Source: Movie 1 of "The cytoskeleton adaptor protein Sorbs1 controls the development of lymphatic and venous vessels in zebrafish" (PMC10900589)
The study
The authors make zebrafish sorbs1 mutants and knockdowns, image their blood and lymphatic vessels live, and use cultured human endothelial cells to ask what Sorbs1 does in vessel formation.

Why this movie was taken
It is the control for time-lapses of sorbs1 mutants (Movies 2 and 3). A living control Tg(fli1a:eGFP)y1 embryo, with GFP in lymphatic, arterial and venous endothelial cells, was grown to 30 h post-fertilization, anaesthetised, embedded in agarose and imaged by confocal at 28 °C. The single panel shows the trunk around the end of the yolk extension, a region with the dorsal aorta, posterior cardinal vein and intersegmental vessels. The display appears inverted, so GFP looks dark on white. Z-stacks (3 µm steps) were taken every 20 min; the methods say for up to 20 h, but this movie's length is not stated. The frames have no clock, labels or scale bar.

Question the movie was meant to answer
In a control embryo, how do endothelial cells of the trunk vessels behave during the period of secondary venous sprouting?

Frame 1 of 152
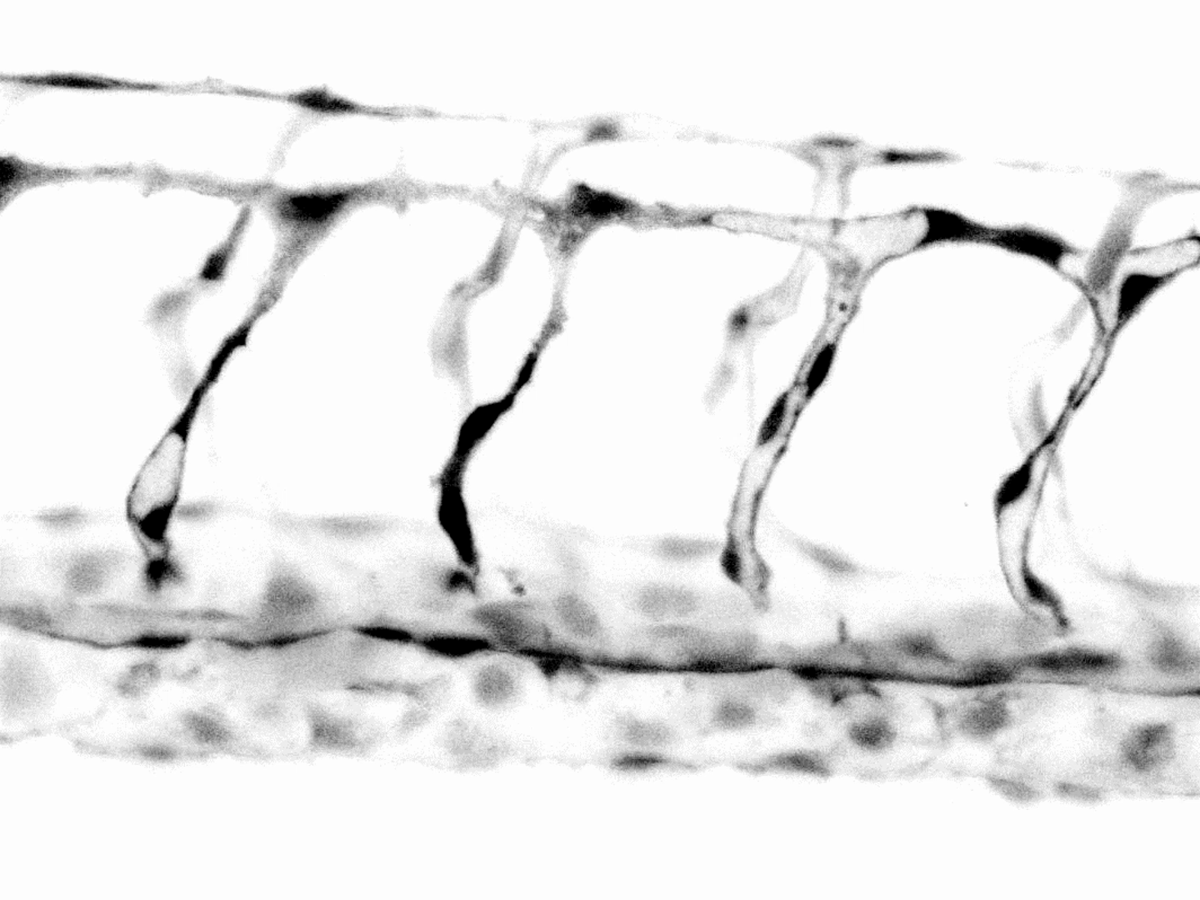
This is the trunk circulation just as the venous and lymphatic systems are about to be added to it. GFP under the fli1a promoter fills the endothelial cells, so each vessel appears as its cell bodies and thin walls. The dorsal aorta runs above the posterior cardinal vein, with a dense line of endothelium between them. One intersegmental vessel per segment climbs from the aorta on each side, with the fainter set belonging to the far side.

Primary, arterial sprouting is essentially finished: these vessels reach the dorsal side and join neighbours into the paired dorsal longitudinal anastomotic vessels. Tube formation is uneven. Two near-side vessels have long pale lumens between thin walls, while the other two are still largely narrow cords with thick cell bodies, one with only a local lumen near its base.

From other work, Vegfc–Flt4 signalling next drives a second wave of sprouts from the vein. Most of them join an intersegmental vessel whatever its fate: if the link is kept and the aortic root lost, the vessel becomes a vein; if the link detaches, the sprout goes on to form lymphatic precursors (PMC6737902). I see no clear venous sprout yet. A small spike near the aorta–vein boundary and a detached, beaded fragment beside the base of the second, most cord-like vessel could be filopodia. This control sets the normal behaviour against which loss of Sorbs1, a cytoskeletal adaptor, will be judged.

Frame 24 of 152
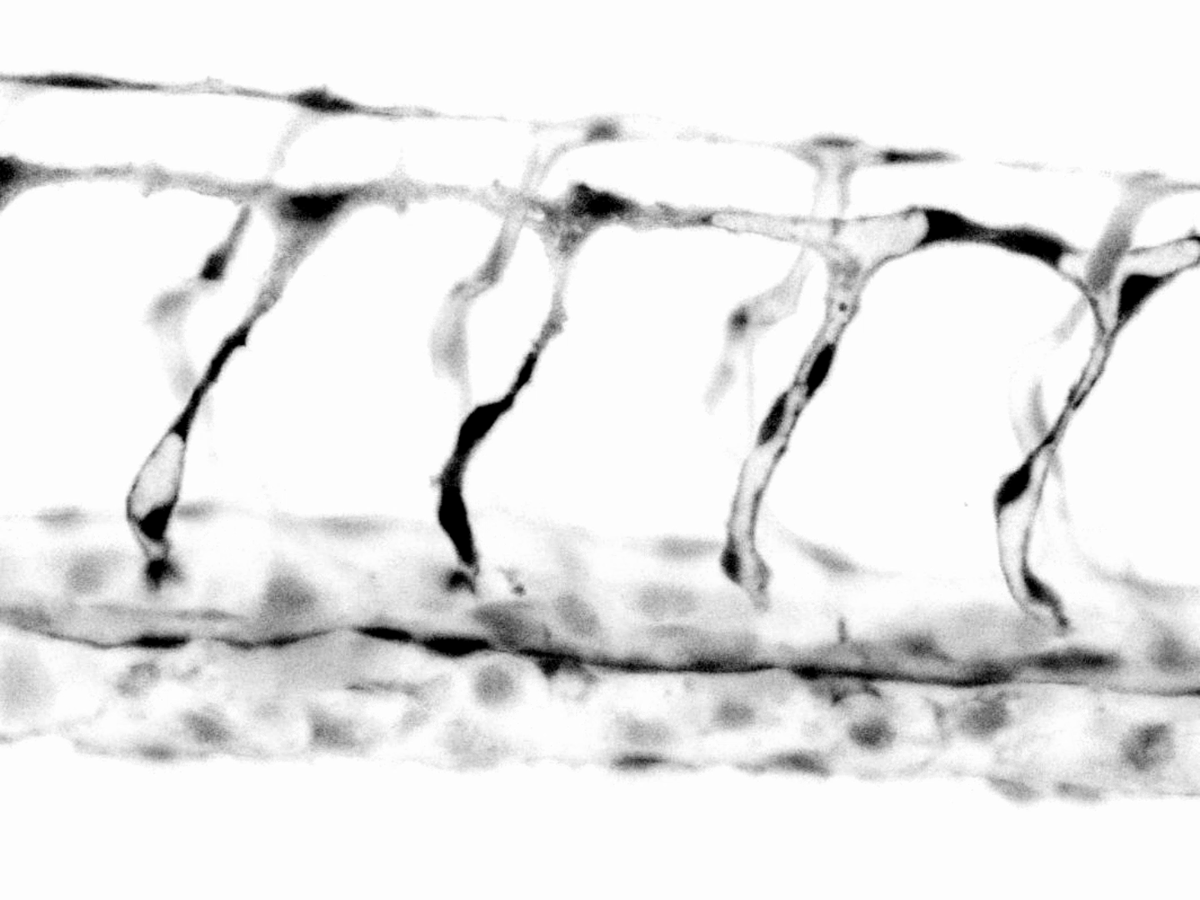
The endothelium shows no change in this interval because no time passes in it: a single stack is held on screen, so every cell body, lumen and fine protrusion keeps the same shape and place, including the spike at the aorta–vein boundary and the short lumen at the base of one intersegmental vessel. This is not quiescence. In live zebrafish, endothelial filopodia extend and retract within minutes, so real 20-minute stacks would differ. Frames therefore cannot be read as one stack each; that would make 152 frames about 50 h, well beyond the stated 20 h maximum.

So this interval does not show that venous sprouting is delayed, that the narrow cords have failed to open, or that the spike is stable. The vein still has no clear secondary sprout, and the arterial intersegmental vessels remain the only evident connections to the dorsal vessels.

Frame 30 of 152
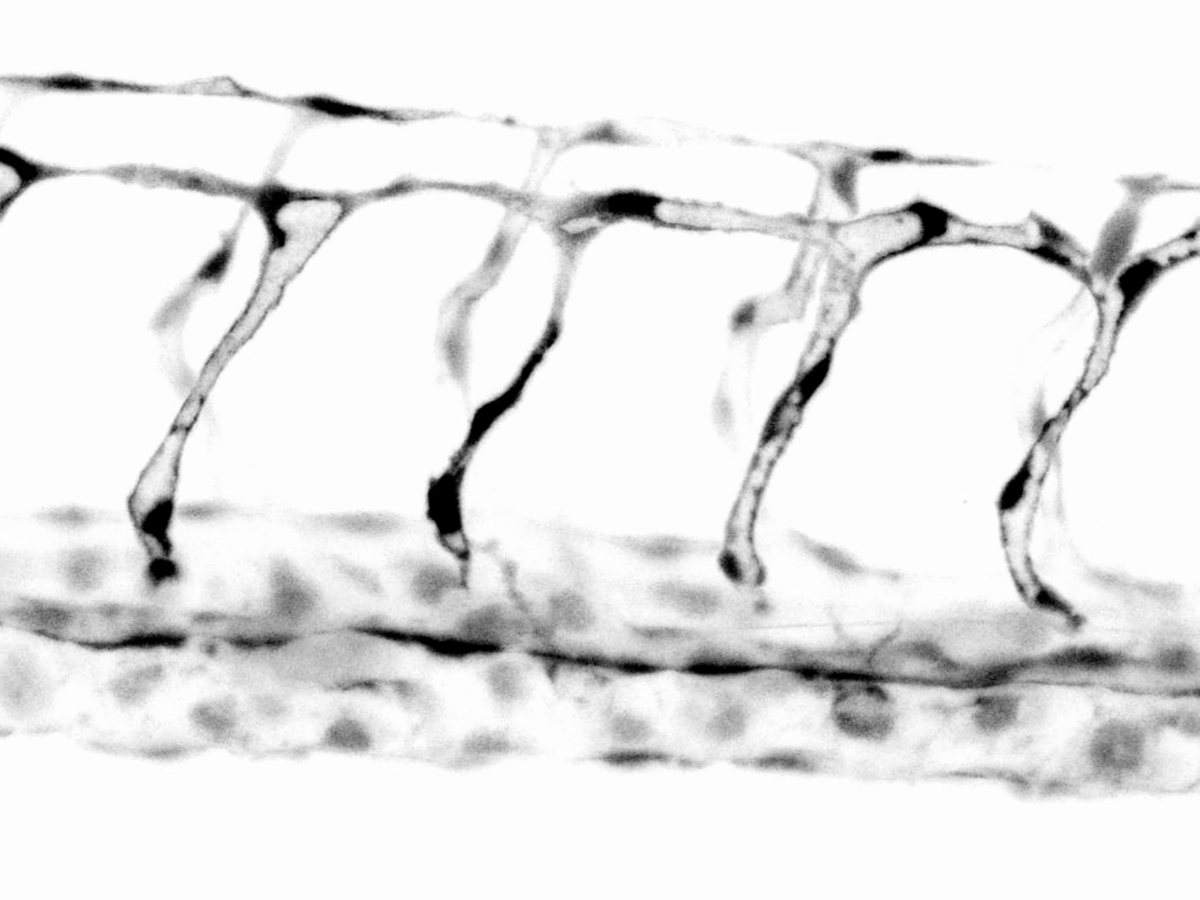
The endothelium is now changing on two fronts, probably within one 20-min stack interval: arterial tubes are opening and the vein is starting to probe dorsally. The near-side intersegmental vessel that had only a basal lumen is now hollow along nearly its whole length, widening where it joins the dorsal vessel. In other zebrafish work, blood pressure drives apical membrane forward through such cords; that probably contributed here, although separate pockets may also have fused. Its neighbour is still mostly a solid cord, but has small pockets at its base and dorsal junction, while its lower cell body has become more compact, perhaps through rearrangement or rounding. The near-side dorsal vessel has smoothed as its short protrusions retracted, consistent with stabilisation after anastomosis.

Near the aorta–vein boundary, thin, branched processes now stand at two sites, where only a beaded fragment and a short spike were visible before. One points toward the base of the cord-like vessel. They are probably filopodia of early venous sprouts, but no cell body has followed and no connection is clear, so arterial-to-venous remodelling is not yet shown.

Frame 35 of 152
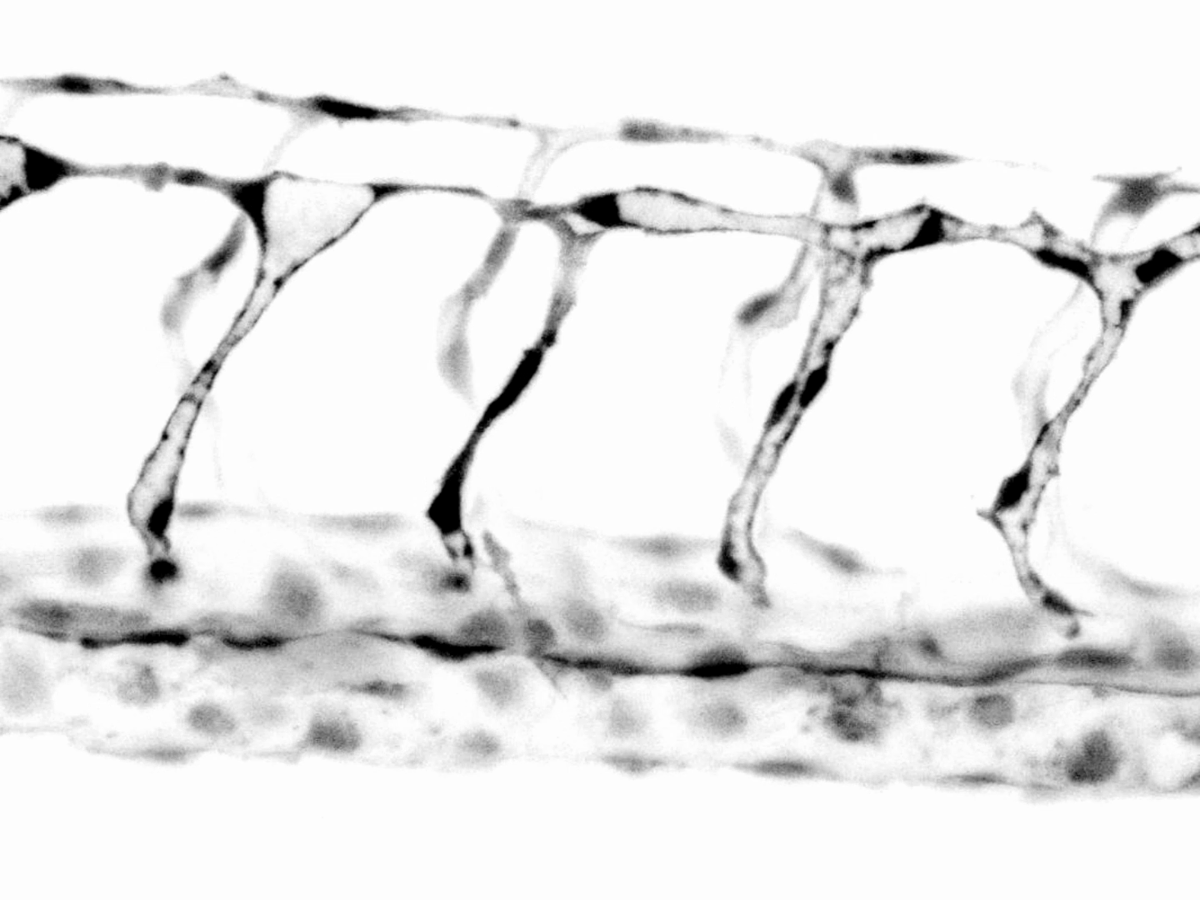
A venous sprout is now probably committing beneath the cord-like intersegmental vessel. Its fine process has become a thicker strand from the aorta–vein boundary to beside that vessel's base, with a dark swelling low on the strand that may be a cell body starting to follow. In other zebrafish work, Vegfc–Flt4 signalling drives this step. The tip lies beside the arterial base, but contact or fusion cannot be judged. At the second site, the branched filopodia have largely withdrawn, so probing there has not yet produced a lasting sprout.

Lumens are being reshaped too. The first intersegmental vessel's dorsal junction has ballooned while its stalk narrowed, and a dorsal-vessel segment has widened. Fluid pressure meeting a still-narrow outlet probably contributes, alongside wall-cell rearrangement. The cord remains mostly solid; its compact lower cell has stretched upward without visible daughters, favouring a shape change over mitotic rounding. The last intersegmental vessel has put out a new lateral spike near its base, so arterial endothelium remains exploratory.

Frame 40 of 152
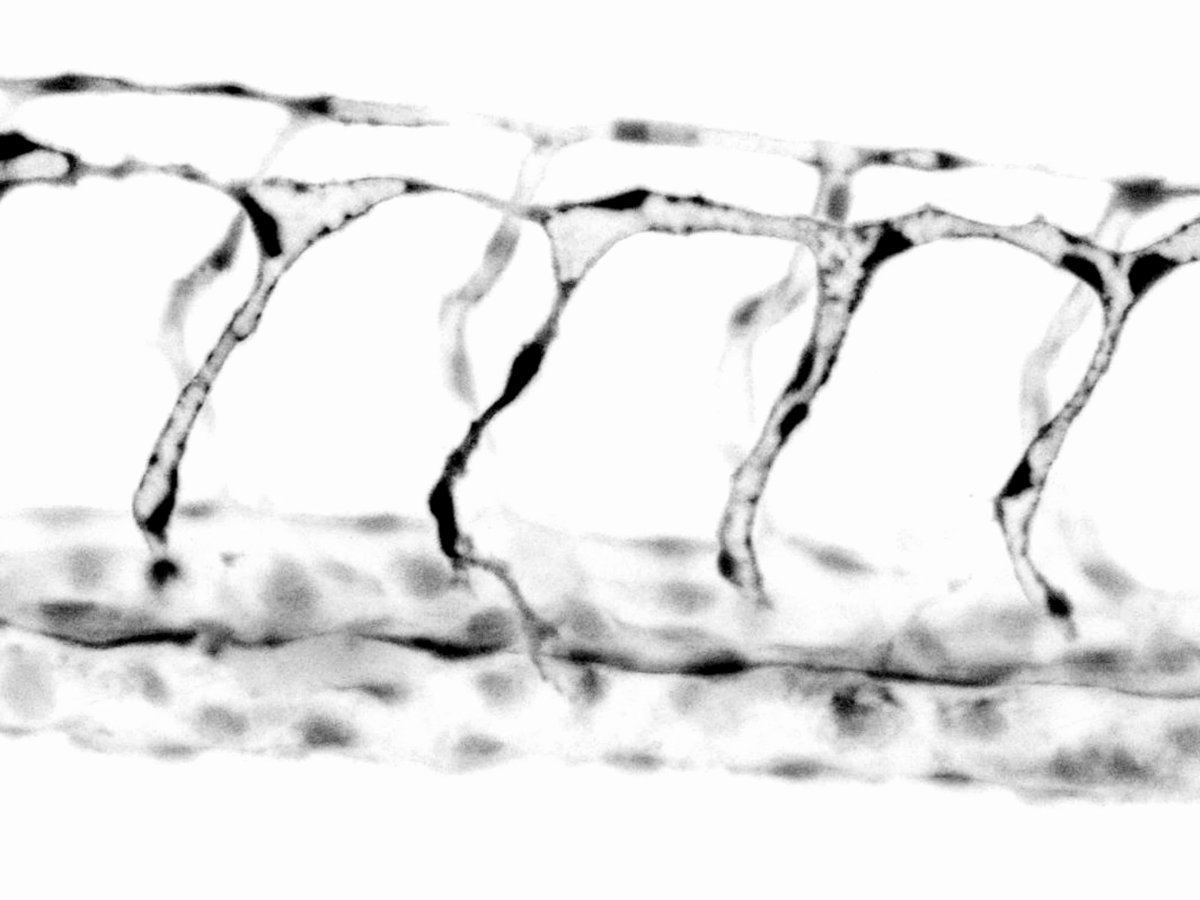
The venous sprout has now reached the cord-like intersegmental vessel: its strand runs unbroken from the vein, past the aorta–vein boundary, to the arterial base, where the two look continuous. This is probably the first contact that could turn this vessel into a vein, although a close overlap cannot be excluded. The strand has no visible lumen, a faint stub still points toward the aorta, and the swelling I took for a possible cell body has not climbed, so neither flow nor a change of identity is shown.

The same vessel is hollowing from its dorsal end, where a wide lumen now joins that of the dorsal vessel while the stalk below stays largely solid. Fluid pressure arriving through neighbouring vessels probably helps, since the route from its own aortic base looks closed. The first vessel's ballooned junction has lengthened along the dorsal vessel, its adjoining cell body sliding ventrally. The last vessel's lateral spike has mostly retracted, consistent with transient probing.

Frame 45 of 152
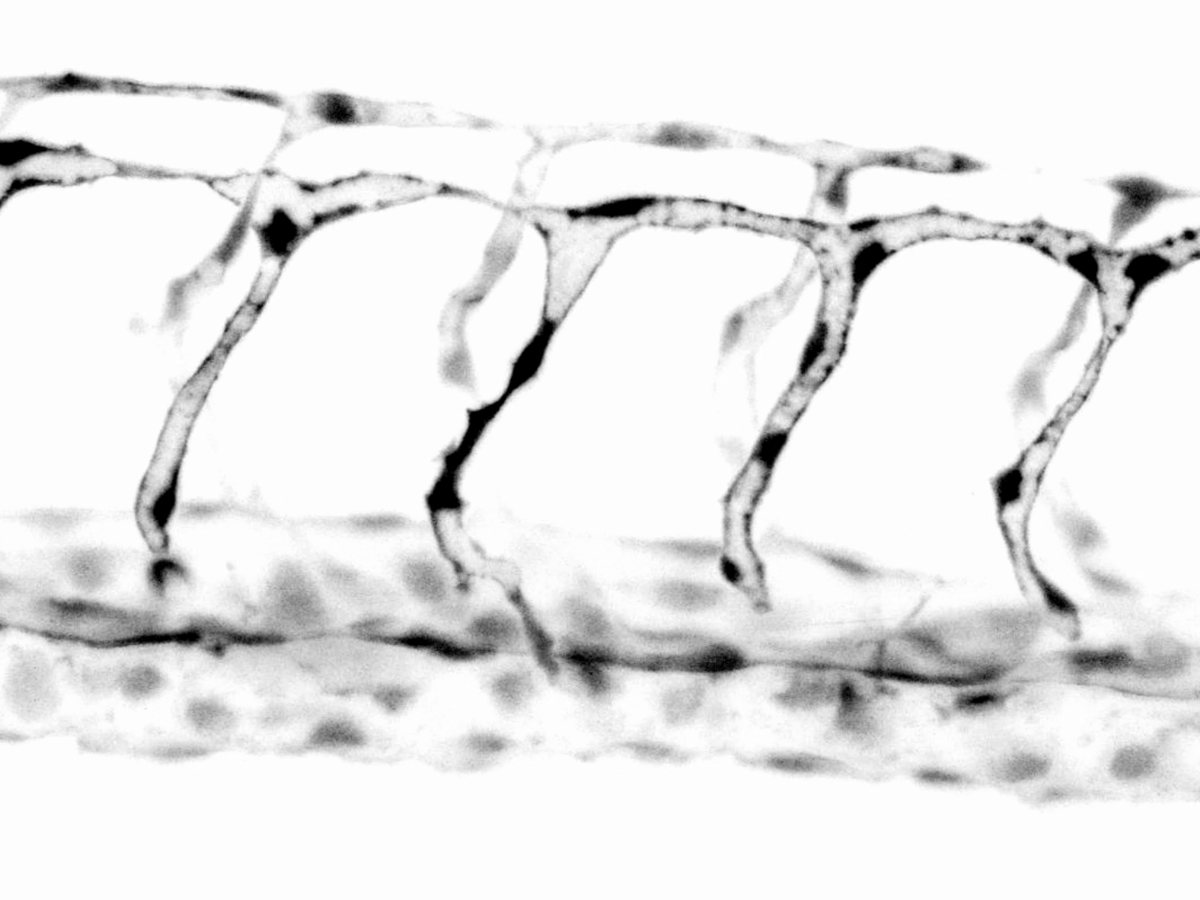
The cord-like intersegmental vessel is now hollowing from both ends, and its base and the venous sprout are remodelling together. The lumen at its dorsal junction has pushed farther down the stalk, while a pale space between thin walls has opened at the base, where a dense cell body filled the vessel before. That cell material now lies higher, suggesting dorsal migration or rearrangement. The strand from the vein has thickened, and its upper part looks pale-cored and continuous with the basal space, which strengthens the case for a real connection. The arterial stub persists, so the vessel may have a link to both aorta and vein; its solid middle argues against through-flow yet.

Farther along, between the last two intersegmental vessels, long, fine filopodia again rise from the aorta–vein boundary, so venous probing there has probably resumed after its withdrawal. In the first vessel, the ballooned dorsal junction has narrowed as its cell body became compact, showing that lumen expansion is reversible.

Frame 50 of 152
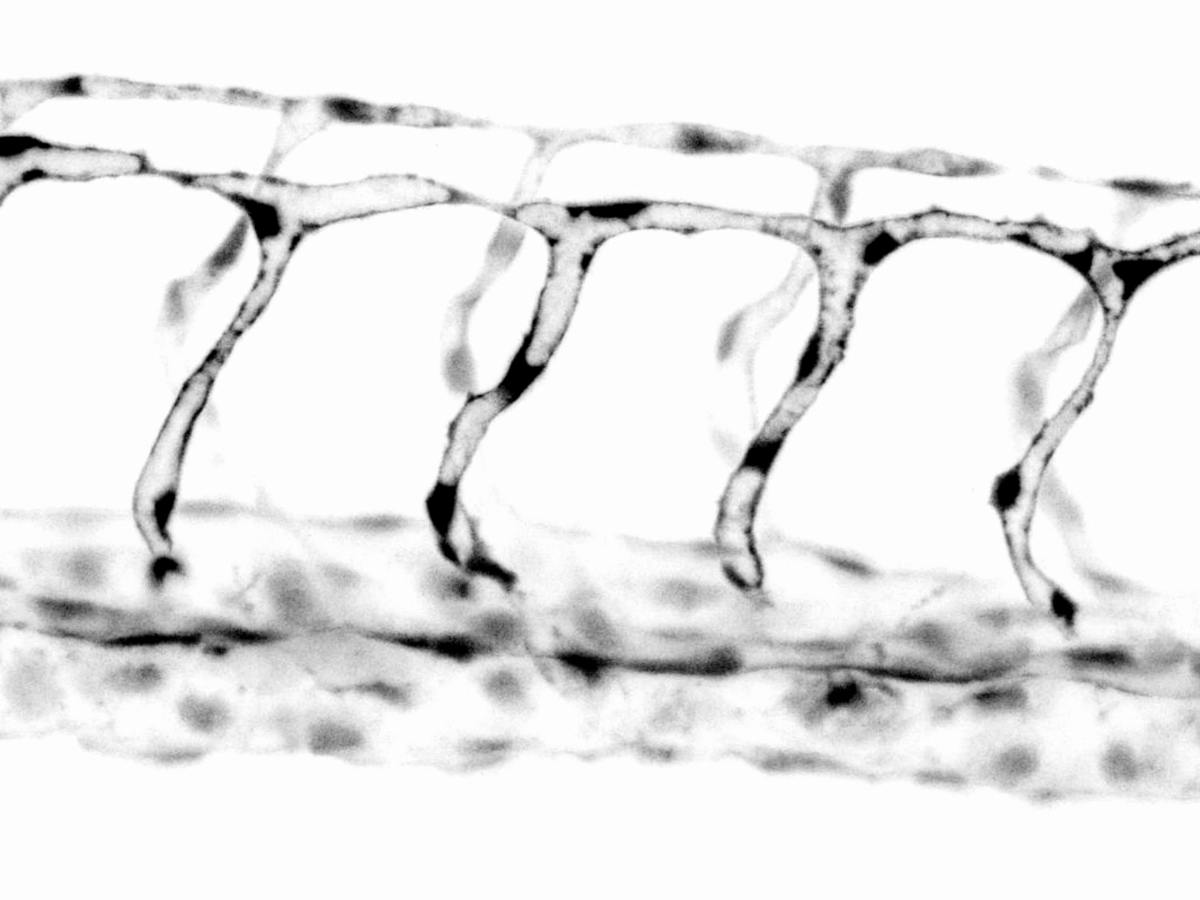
The cord-like intersegmental vessel has rapidly turned into a series of lumens, while cytoplasm from its venous sprout has probably moved up to its base. Its solid middle is now a tube between two compact cell bodies, with the dorsal lumen ending bluntly against the upper one. The endothelium there has probably rearranged around expanding apical space, but the plug still argues against an open path for flow.

At the base, the pale bridge has collapsed, and dense cytoplasm sits beside the arterial root. The strand below it has thinned to a faint wall that still crosses the aorta–vein boundary, beside a small new pale space. The sprout cell has probably climbed and left a thin tail that may be starting to hollow; nothing shows that the link has broken, but its weakness leaves the connection unproven.

At the site between the last two vessels, a long filopodium persists as a faint, beaded line. A compact, spiky cell body now stands out in the upper vein below it, perhaps a cell preparing to sprout or divide. Over the aorta between the first two vessels, the dim processes of the previous view have become finely branched, though their origin is unclear.

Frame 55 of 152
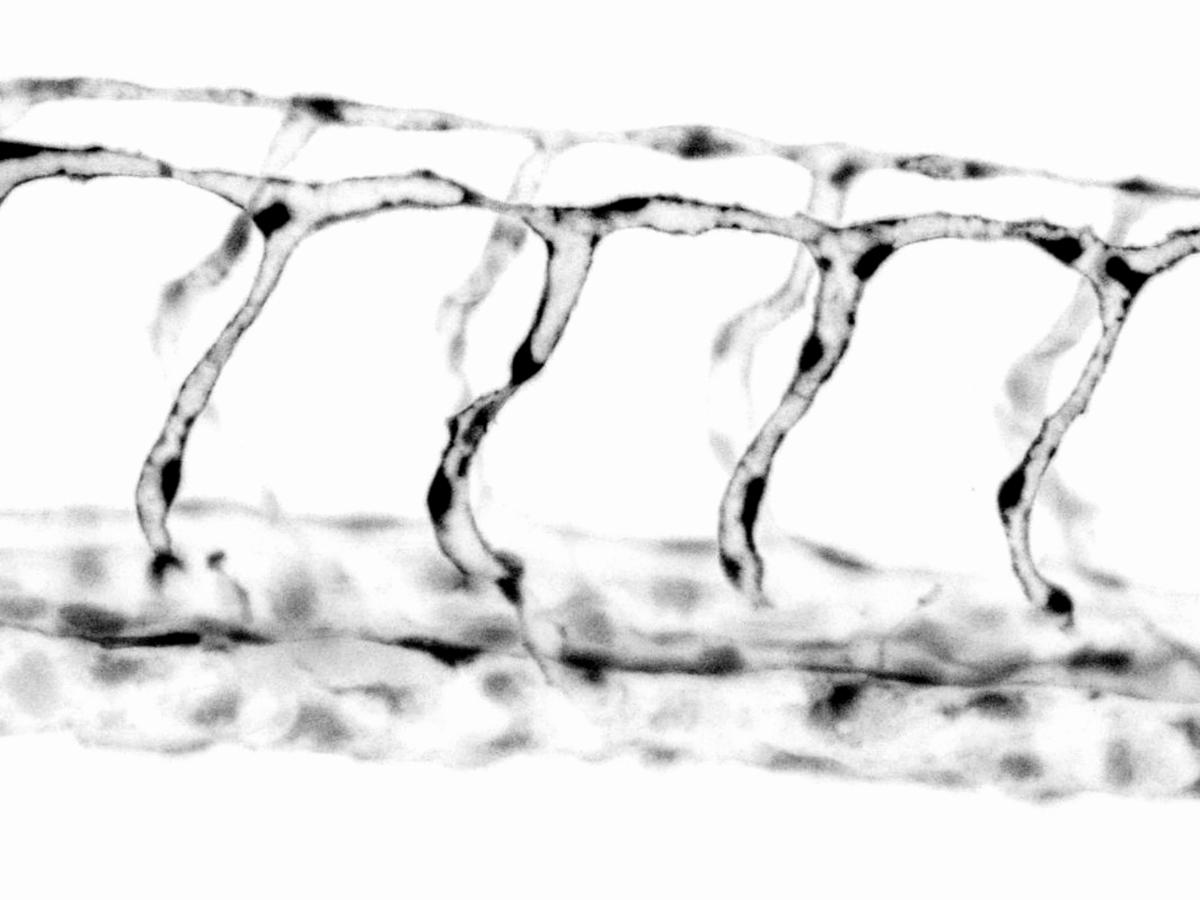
The venous link beneath the cord-like intersegmental vessel is strengthening: a thin wall now runs clearly from the dense cell at that vessel's base across the aorta–vein boundary, and the pale space beside it has rounded out, as though the strand is hollowing. Patency and flow remain unproven.

The lumen inside this vessel has moved rather than simply grown. Its basal space has widened below the lower cell, while the middle tube has narrowed and filled with dense, irregular cytoplasm. The upper cell still caps the dorsal lumen, so pressure and fluid may be shifting between unconnected pockets as cells rearrange. In the next vessel, by contrast, the cell that plugged the lower lumen has slid ventrally by about a sixth of the vessel's height and flattened along one wall, leaving an apparently continuous tube beside it.

Between the first two vessels, the fine processes over the aorta have become a curved strand with a dense tip near the first vessel's base, probably a second venous sprout. The spiky vein cell has become less compact, without clear daughters or a sprout.

